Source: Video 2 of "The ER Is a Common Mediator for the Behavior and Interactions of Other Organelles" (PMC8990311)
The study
The authors film chloroplasts, mitochondria, peroxisomes and the endoplasmic reticulum in living Arabidopsis seedlings carrying fluorescent markers, to ask how near these organelles are to each other, and for how long, in unstressed and stressed cells.

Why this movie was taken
It belongs to the high-light stress experiments. A triple transgenic line (SFR2mRFP-GPerox-Ymito) was imaged after 5 min of light at about 450 µmol per square metre per second. Chlorophyll is shown in false-colour blue, the plastid outer envelope membrane in red, mitochondria in yellow and peroxisomes in green (the paper's table swaps the last two, but the text and captions for this line agree on these colours). Single panel, confocal time-lapse, about 60 frames over about 120 s (one frame roughly every 2 s). Scale bar 5 µm. The cell type is not stated for this movie; related movies show hypocotyl cells.

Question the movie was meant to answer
After a short high-light exposure, how do mitochondria and peroxisomes behave relative to chloroplasts and to each other, in position, time spent nearby and shape?

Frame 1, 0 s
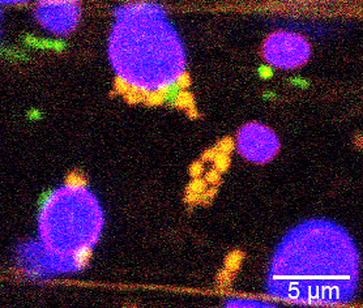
The organelles here are partners in photorespiration: when Rubisco fixes oxygen, chloroplasts export glycolate, peroxisomes oxidise it and make glycine, and mitochondria convert that to serine, which returns through peroxisomes. In plant cells generally, actin and myosin move mitochondria and peroxisomes, so lasting proximity implies they are held or confined. Strong light can raise photorespiration, excess reductant and reactive oxygen; the movie asks where the smaller organelles stay afterwards.

After 5 min of high light, many mitochondria are already grouped. Small, rounded units pack along one end of a large chloroplast, with a peroxisome wedged among them and against the envelope, so all three partners sit together. A second cluster, probably separate mitochondria bunched around a small gap, reaches toward a smaller chloroplast. Another chloroplast, clearly outlined by SFR2-mRFP, carries mitochondrial signal at two places and a peroxisome on its flank. Association is not universal: one peroxisome lies free, and others are elongated, either by real stretching or by movement during the scan.

Thin boundaries suggest an elongated cell, its dark interior probably mostly vacuole, which would squeeze organelles together. One frame cannot separate tethering from crowding, light microscopy cannot prove membrane contact, and without an unstressed view this clustering cannot yet be credited to light.

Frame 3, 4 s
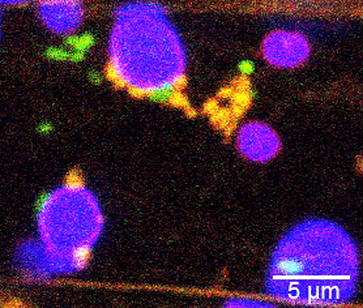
Two populations separate here: mitochondria held at a chloroplast and a cluster that is travelling. The free mitochondrial cluster moves about 4 µm in 4 s, roughly 1 µm/s, a pace typical of actin–myosin transport or the streaming it drives. It slides past the small chloroplast, which barely shifts, so that proximity was a passing encounter. Its mitochondria keep their central gap but repack from an elongated group into a triangle, as loosely linked units, or units sharing a cytoplasmic strand, would.

The mitochondria on the large chloroplast stay, though they spread along its envelope into a thinner layer, with their peroxisome still wedged in. This fits a hold that permits sliding, or confinement in a thin cytoplasmic film.

Peroxisomes also differ. One remains on the lower chloroplast's flank; another leaves its chloroplast and meets the moving cluster's tip. One appears to cross a large chloroplast at about 2 µm/s, so overlap alone does not mean attachment.

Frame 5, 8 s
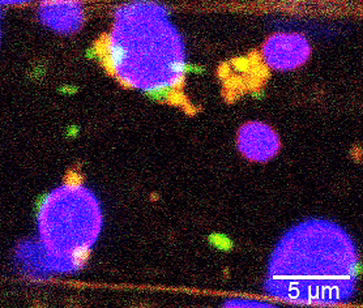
The travelling mitochondrial cluster has left one small chloroplast and come up against another, slowing from roughly 0.8 to 0.3 µm/s as it arrives. That could reflect capture, crowding near the envelope or waning transport. It slides past two peroxisomes that hardly move. The one met at its tip shifts less than 0.5 µm while the mitochondria advance until their gap lies beneath or around it, and a fainter one keeps its place and so ends up at the trailing edge. The overlap is therefore made by mitochondria passing nearly stationary peroxisomes, probably at a slightly different depth, rather than by a cluster carrying its photorespiratory partners.

On the large chloroplast, mitochondria bunch higher along one flank as peroxisomes from the nearby group reach it. The wedged peroxisome and the mitochondrial tail hold their place while another peroxisome appears on the opposite flank. Partners thus come and go around a more persistent core.

A peroxisome, probably the one that was over the other large chloroplast, is now free in the cell. The lower chloroplast keeps its mitochondria and peroxisome throughout, which favours local holding or confinement over uniform streaming.

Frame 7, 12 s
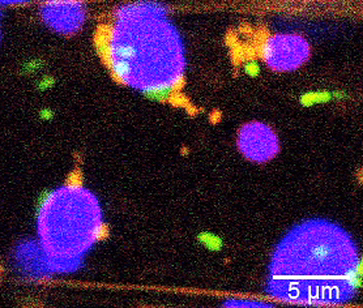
The travelling mitochondria were not stopped at the small chloroplast, so the slowing at 8 s was not firm capture. They slide along its flank at about 0.5 µm/s, keeping their gap, and now overlap its edge. The peroxisome over that gap still barely moves while the mitochondria pass, and ends just outside them, so it was probably never enclosed. A second peroxisome, stretched, leaves at about 1.3 µm/s.

A small mitochondrion, probably shed from the cluster's trailing tip, heads toward the large chloroplast's mitochondrial tail, suggesting exchange between groups, though it has not joined. A second, still smaller mitochondrion runs in the same region at about 1 µm/s, coming from beside the lower chloroplast.

The lower chloroplast shows that staying close need not mean staying still: one mitochondrion travels about 2 µm along the envelope while another mitochondrion and a peroxisome hold position. A mobile attachment, or transport within thin surrounding cytoplasm, could explain this. The large chloroplast's wedged peroxisome also stays.

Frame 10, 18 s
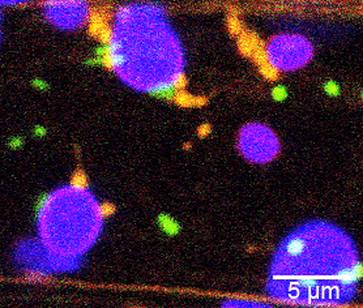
The travelling mitochondrial cluster rearranges as it passes the small chloroplast. One end extends along the envelope while the other trails, the central gap closes, and by 18 s the mitochondria form a file about 5 µm long beside a nearly stationary chloroplast. Pulling along an actin-supported strand is probable; adhesion to the envelope or squeezing into thin cytoplasm could also align them.

A second peroxisome arrives at nearly 2 µm/s, sits beside the first at the cluster's tip by 16 s, and the pair has separated by 18 s, so this peroxisome pairing lasts only seconds. The free peroxisome below moves, pauses and moves again, as intermittent motor transport would.

On the large chloroplast, mitochondria shift until they bridge to its neighbour, joined by a peroxisome; the wedged peroxisome persists. The small mitochondrion drifts away from the tail, so the exchange suggested at 12 s is not supported. The lower chloroplast's mobile mitochondrion climbs further, then stops, consistent with sliding along the envelope and re-anchoring.

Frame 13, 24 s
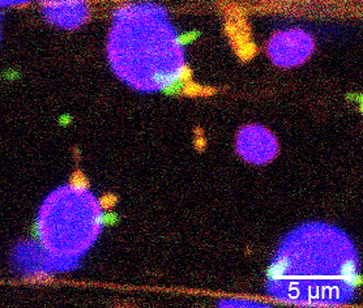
The cell breaks some of these associations and assembles a new one within 6 s. The mitochondrial file draws back from the small chloroplast at about 0.5 µm/s, shortens, and has come clear of the envelope by 22 s. This weakens firm adhesion as the cause of its alignment and favours transport along a strand. The peroxisomes that had met at its tip leave the other way, the slower-starting one at about 1.7 µm/s, so file and peroxisomes are moved independently.

On the large chloroplast, the mitochondrial bridge is gone by 22 s, probably moved out of the optical section. Two peroxisomes cross the chloroplast's face, presumably in thin cytoplasm above or below it. One speeds up to nearly 2 µm/s and emerges opposite; the other slows beside the wedged peroxisome and mitochondrial tail, both still in place. In open cytoplasm, the two small free mitochondria, which had been converging, meet end to end by 22–24 s.

The free peroxisome reaches the lower chloroplast at about 0.6–0.8 µm/s and settles beside the mobile mitochondrion, bringing all three photorespiratory partners together. Whether it is captured needs longer observation. The opposite peroxisome slides along the envelope, showing that peroxisomes too can remain close while moving.

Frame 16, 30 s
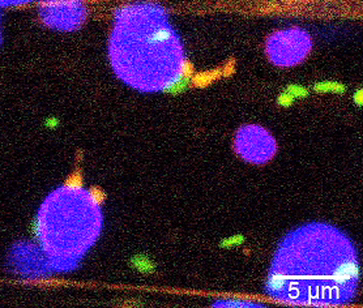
The peroxisome that had completed the trio at the lower chloroplast was not captured. It probably crosses the chloroplast's face at 26 s, returns to the flank at 28 s and is free below by 30 s, leaving at about 1.5 µm/s. The two mitochondria and the opposite peroxisome remain, and the mobile mitochondrion creeps less than 1 µm along the envelope toward its neighbour.

On the large chloroplast, the slowed peroxisome also goes. An elongated peroxisome, probably the same one, touches the mitochondrial tail at 26 s and is over 3 µm away by 28 s, while the wedged peroxisome stays. The peroxisome that had just crossed the chloroplast probably runs on at about 2 µm/s, overlaps the mitochondrial file at 26 s, turns back and is over the chloroplast's face again by 30 s. Fast movers and long-stayers thus share one site, which suggests selective anchoring more than simple crowding.

That tail lengthens and swings outward with its base in place, as if pulled along a strand. The small mitochondrion moves toward it and vanishes by 30 s; joining and leaving focus are both possible. The mitochondrial file withdraws to the cell margin at nearly 1 µm/s and disappears, more likely transported out of the section than dispersed.

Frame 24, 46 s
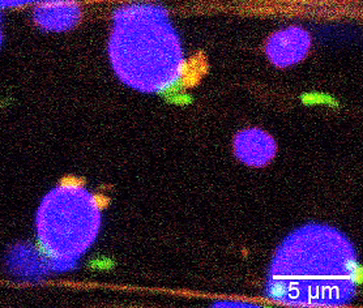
The cell now draws mitochondria back to their chloroplasts while many peroxisomes visit and leave. On the large chloroplast, the outstretched mitochondrial tail folds inward between 32 and 38 s, then remains a compact cluster with its base at the envelope. Release of an actin-based pull, or transport back toward the base, could do this. The lower chloroplast's upper mitochondrion keeps a thin extension until 42 s; it bends toward the flank mitochondrion, and by 46 s a similar thread rises from that one, so the two may briefly share it.

The wedged peroxisome stays throughout. A visitor reaches it at about 2 µm/s by 40 s, has gone by 44 s, and the same or another arrives at 46 s. A peroxisome coming from the other large chloroplast slows to 0.7 µm/s at the lower chloroplast's mitochondria, then departs at about 1.5 µm/s by 42 s, so slowing again does not mean capture. The resident slides along the envelope. On the other large chloroplast, however, peroxisomes stay on both flanks throughout, so long holding is not special to mitochondria.

Free peroxisomes gather in a short chain until 34 s, and one bears a thin tail about 1 µm long. That resembles a peroxule, an extension seen in Arabidopsis seedlings within minutes of high light [PMC4740372], but a small second peroxisome could mimic it.

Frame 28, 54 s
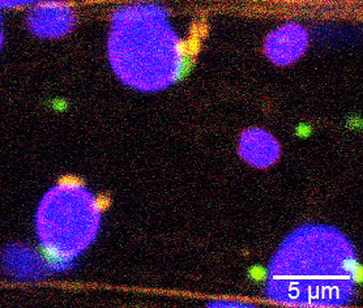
The cell shifts an attached group along a chloroplast without breaking it up. On the large chloroplast, the mitochondrial tail re-extends toward the cell margin, fastest after 52 s, and its base slides over 1 µm along the nearly stationary envelope. The wedged peroxisome, so far fixed, follows from the lower end onto the flank, staying beside the mitochondria. Its anchor is therefore mobile. Mitochondria and peroxisome may be linked to each other, or drawn along by the same actin strand or cytoplasm.

The visiting peroxisome instead leaves at nearly 2 µm/s, then slows almost to a stop in open cytoplasm by 54 s. Pausing thus needs no chloroplast, so pauses alone are poor evidence of capture.

Both mitochondria hold on the lower chloroplast. A peroxisome nears its resident one, then merges into that signal or leaves focus by 54 s. At the other large chloroplast, a peroxisome that has probably stayed over the face or flank since about 10–14 s slides just outside the envelope at 50 s and lingers there, while others remain packed on the opposite flank. Peroxisomes too can stay by one chloroplast for well over half a minute.

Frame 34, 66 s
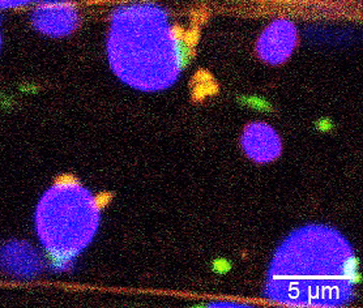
Mitochondria are being gathered into a new group. Two leave the cell margin from 58 s at about 0.9 µm/s, a third follows at about 1 µm/s, and by 66 s they form a compact cluster less than 1 µm from the large chloroplast's resident group. Following one route and slowing there suggests a shared actin track; capture is unproven. They may be the file lost at 30 s. The small chloroplast beside their route shifts about 0.7 µm and turns nearly 20° over the same seconds, so small chloroplasts are also moved by pulls or flow. The resident peroxisome moves nearly 1 µm up the envelope, still beside its mitochondria.

Peroxisomes remain independent. One approaches another small chloroplast, reverses as a second passes at 60 s, and leaves at up to 0.8 µm/s. The second stalls, elongated, near the new cluster. Opposite directions favour individual motor transport over bulk streaming.

The other large chloroplast releases the peroxisome that had lingered outside its flank for about 14 s, ending a stay of probably over 50 s; the peroxisomes on its far flank remain. At the lower chloroplast, a peroxisome separates from the resident's signal and leaves, so the merger suggested at 54 s was probably only overlap; both mitochondria hold.

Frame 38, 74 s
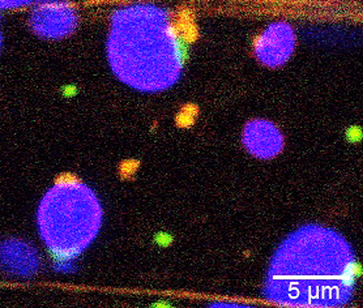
The lower chloroplast loses one of its two long-held mitochondria, so an association lasting over a minute can still be released. The flank mitochondrion stretches outward, is free by 70 s, and moves off at about 0.5 µm/s before slowing; a motor probably overcame its hold, though the anchor itself may have let go. Its partner and the resident peroxisome stay.

The newly gathered mitochondria split by 68 s. One moves along the large chloroplast's wedged peroxisome and by 74 s has probably merged into the resident group, better evidence for exchange than the small mitochondrion gave. The other two stay paired and drift away at about 0.2 µm/s, so the group was not captured as a whole. Pair and lone mitochondrion approach each other, perhaps along one cytoplasmic strand.

The wedged peroxisome persists. Free peroxisomes move and slow without settling on a chloroplast. Mitochondrial signal appears on another small chloroplast at 74 s, too recent to call attachment.

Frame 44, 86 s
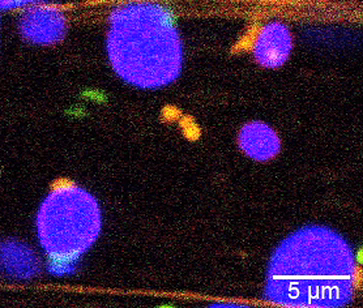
The large chloroplast's long-lived association comes apart, and here the peroxisome outlasts its mitochondria. The mitochondria shrink toward the cell margin and are gone by 82 s, carried off or out of focus, while the wedged peroxisome slides over 2 µm up the envelope and dims. The 46 s suspicion that long holding is not special to mitochondria is strengthened. On the other large chloroplast, the far-flank peroxisomes, present since about 14 s, have cleared the envelope by 82–86 s, so their hold is long but not permanent.

The mitochondrion released by the lower chloroplast closes on the drifting pair at 0.3–0.6 µm/s, with a pause near 80 s. It trails a thin extension, as if pulled along a strand, while the pair pivots in place. By 86 s the three form a chain with visible constrictions, so this is contact, not demonstrated fusion, and it happens away from any chloroplast.

The peroxisome that left the other large chloroplast at 66 s reaches the lower one at 80 s, crosses its face while slowing from 1.6 to 0.9 µm/s, meets its mitochondrion at 84 s and is gone at 86 s. One peroxisome thus serves two chloroplasts in turn, with very different stays. The small chloroplast's mitochondrion slides around the envelope and stays, and more mitochondria appear on its flank at 86 s, possibly those lost from the large chloroplast.

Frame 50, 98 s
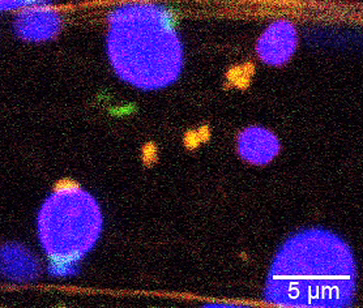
The mitochondria show that contact between them can be temporary. Their chain bends as the pair pivots between 92 and 94 s, leaving the lone member joined by a thin thread that is still visible at 96 s. By 98 s it has broken away at about 1 µm/s, while the pair stays put. The lone one is probably the mitochondrion released by the lower chloroplast. The thread could be a stretched matrix-filled tubule or closely pressed tips, so brief fusion is possible but unproven.

The small chloroplast also loses its mitochondria, so the attachment suggested at 86 s did not last. The group moves off at about 0.7 µm/s and then slows, while a mitochondrion overlapping the chloroplast slides out last and joins it. All are clear of the envelope by 96–98 s, still clustered, so mitochondria can stay grouped without a chloroplast.

Two peroxisomes shift together, up to about 0.6 µm/s, probably along a shared strand. The lower chloroplast keeps its remaining mitochondrion and resident peroxisome, showing that hold varies between chloroplasts.

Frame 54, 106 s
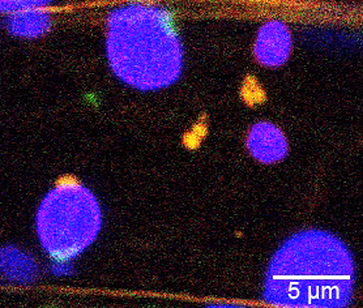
The cell transports individual organelles rather than whole neighbourhoods. The lone mitochondrion speeds up from about 1.2 to 1.9 µm/s toward the cell margin and is gone by 104 s. Its thin extension points forward, as if a motor pulls its leading tip along an actin strand. At 106 s the otherwise stationary mitochondrial pair also puts out a short extension, perhaps the start of a similar pull.

The two peroxisomes separate: one reaches about 2 µm/s and leaves the field, while the other barely drifts. Their earlier joint shift was therefore no lasting link.

The clustered mitochondria were not finished with the small chloroplast, as the 98 s note implied. A projection touches its envelope again at 100–102 s, then withdraws, and the compact group moves toward the next small chloroplast at about 0.4 µm/s. Meanwhile, the lower chloroplast keeps its mitochondrion and peroxisome, and the large chloroplast keeps its peroxisome, so selected partners remain held or confined amid this traffic.

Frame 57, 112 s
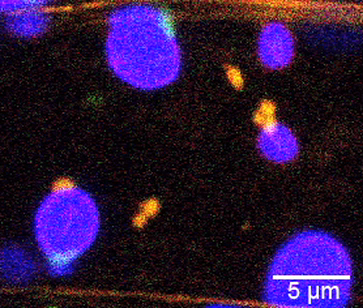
The mitochondria show that a tip's direction does not predict where they will be carried. The pair retracts the extension seen at 106 s, pivots by 108 s, then runs the opposite way at about 1.5 µm/s, so the 106 s suggestion of a starting pull was wrong. A sudden switch from near-rest to a steady run fits a motor engaging an actin strand. The two stay joined at a narrow waist but remain about 2 µm from the lower chloroplast.

A single mitochondrion, perhaps the one lost there earlier, emerges from the cell margin, slowing from about 1.5 to 0.7 µm/s with its thin tip trailing. Drag or a lingering attachment could stretch it.

The cluster extends one mitochondrion toward the next small chloroplast at 110 s and overlaps its envelope by 112 s, even as that chloroplast shifts about 0.7 µm sideways. Contact is too recent to call tethering. The lower chloroplast's mitochondrion and peroxisome, and the large chloroplast's peroxisome, remain.

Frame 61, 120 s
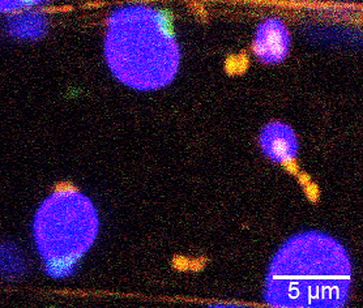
The mitochondrial cluster uses the small chloroplast as a stretch of its route. It crosses the chloroplast as a file, its leading tip moving at about 0.6–0.8 µm/s, and by 120 s a beaded chain projects about 3 µm beyond, with one mitochondrion still over the chloroplast. The chloroplast yields a little, shifting another 0.6 µm by 116 s and then swinging about 0.5 µm back, as brief drag or shared cytoplasmic flow would do. It is not carried along, so the chain is probably pulled along actin beside it, without firm tethering. The single mitochondrion probably joined the cluster by 114 s, its thin tip still trailing.

New mitochondria reach the other small chloroplast from the cell margin or another depth at 114 s, as that chloroplast also shifts about 0.5 µm; part of that group detaches by 120 s while the rest stays. The free pair runs to the opposite margin at about 1.6 µm/s, pauses, then sets off sideways at 1.5 µm/s, probably after switching actin strands.

The lower chloroplast keeps a mitochondrion and peroxisome for the full two minutes, and the large chloroplast its peroxisome. A few lasting, mobile associations thus coexist with many brief visits; attributing either to high light needs an unstressed comparison.

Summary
Chloroplasts, peroxisomes and mitochondria share photorespiration, so proximity could speed metabolite exchange. Here the large chloroplasts barely move, while one small chloroplast turns through about 90° and another is shifted by up to about 1.8 µm (104–116 s). Mitochondria and peroxisomes travel in runs of up to about 2 µm/s, probably on actin with myosin. At 0 s mitochondria pack against a large chloroplast with a peroxisome wedged among them, while another mitochondrial cluster lies free. That cluster slides past nearly stationary peroxisomes and two small chloroplasts, forms a file by 18 s and is gone by 30 s. On the large chloroplast, mitochondria and peroxisome slide together along the envelope by 54 s; the mitochondria are gone by 82 s, but the peroxisome stays. The lower chloroplast releases one mitochondrion by 70 s and keeps another, with its peroxisome, to 120 s. The other large chloroplast holds peroxisomes for over 50 s, and twice one leaves it and then visits the lower chloroplast briefly. Released mitochondria meet others away from chloroplasts (86 s) and separate again (98 s). Late in the movie, mitochondria cross one small chloroplast as a chain. The cell thus combines long, movable associations with many brief visits.

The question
The movie answers it partly. One mitochondrion and two peroxisomes probably stay at their chloroplasts for the full two minutes while sliding along the envelope (0, 54, 86, 120 s). On the other large chloroplast, peroxisomes stay on one flank from about 14 to 80 s, and another remains on or beside it for probably over 50 s, although individuals may swap. Many other visitors leave within about 10 s. Mitochondrion–peroxisome proximity lasts over a minute on the large chloroplast but is otherwise mostly brief. Mitochondria change between compact clusters, files and beaded chains (0, 18, 86, 120 s). Peroxisomes look round or elongated, and one shows a peroxule-like tail at 34 s. In the study's unstressed hypocotyl movie most mitochondria are separate small rods, and large groups form a smaller share than here; yet a large cluster gathers there too, around a plastid extension. Other work reports mitochondria and peroxisomes clustering around chloroplasts in seedlings after high light, first drawn in by reorganised endoplasmic reticulum [PMC4740372]. These clusters fit that, but one cell per condition cannot assign them to light, and one optical section cannot prove membrane contact.

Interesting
First, the large chloroplast's peroxisome moves from its lower end to its upper end, outlasting its mitochondria. I am fairly confident of the path, less of continuous identity. It suggests a mobile tether, or confinement in thin cytoplasm or in endoplasmic reticulum around the chloroplast, which is not labelled here; optical-tweezer pulling, with and without actin inhibitors, plus a reticulum marker, could distinguish these.

Second, mitochondria stay grouped away from chloroplasts and separate through a thin thread (94–98 s). The grouping is clear, but its cause is not: brief fusion, adhesion or a shared strand are possible. Photoactivating a matrix marker in one mitochondrion would show whether contents mix.

Third, the lower chloroplast has a blunt chlorophyll-containing lobe at the end where its peroxisome settles, clear once an overlapping neighbour moves away. Chlorophyll already reaches this far at 0 s, before the peroxisome slides there from the flank (about 24–54 s), and the bright outer-envelope outline closes above the lobe. A separate chloroplast or a part at another depth is therefore more likely than a protrusion shaped by the contact, leaving the peroxisome lodged in the notch between them. Confidence is low; three-dimensional time-lapse with a stromal marker would test it.

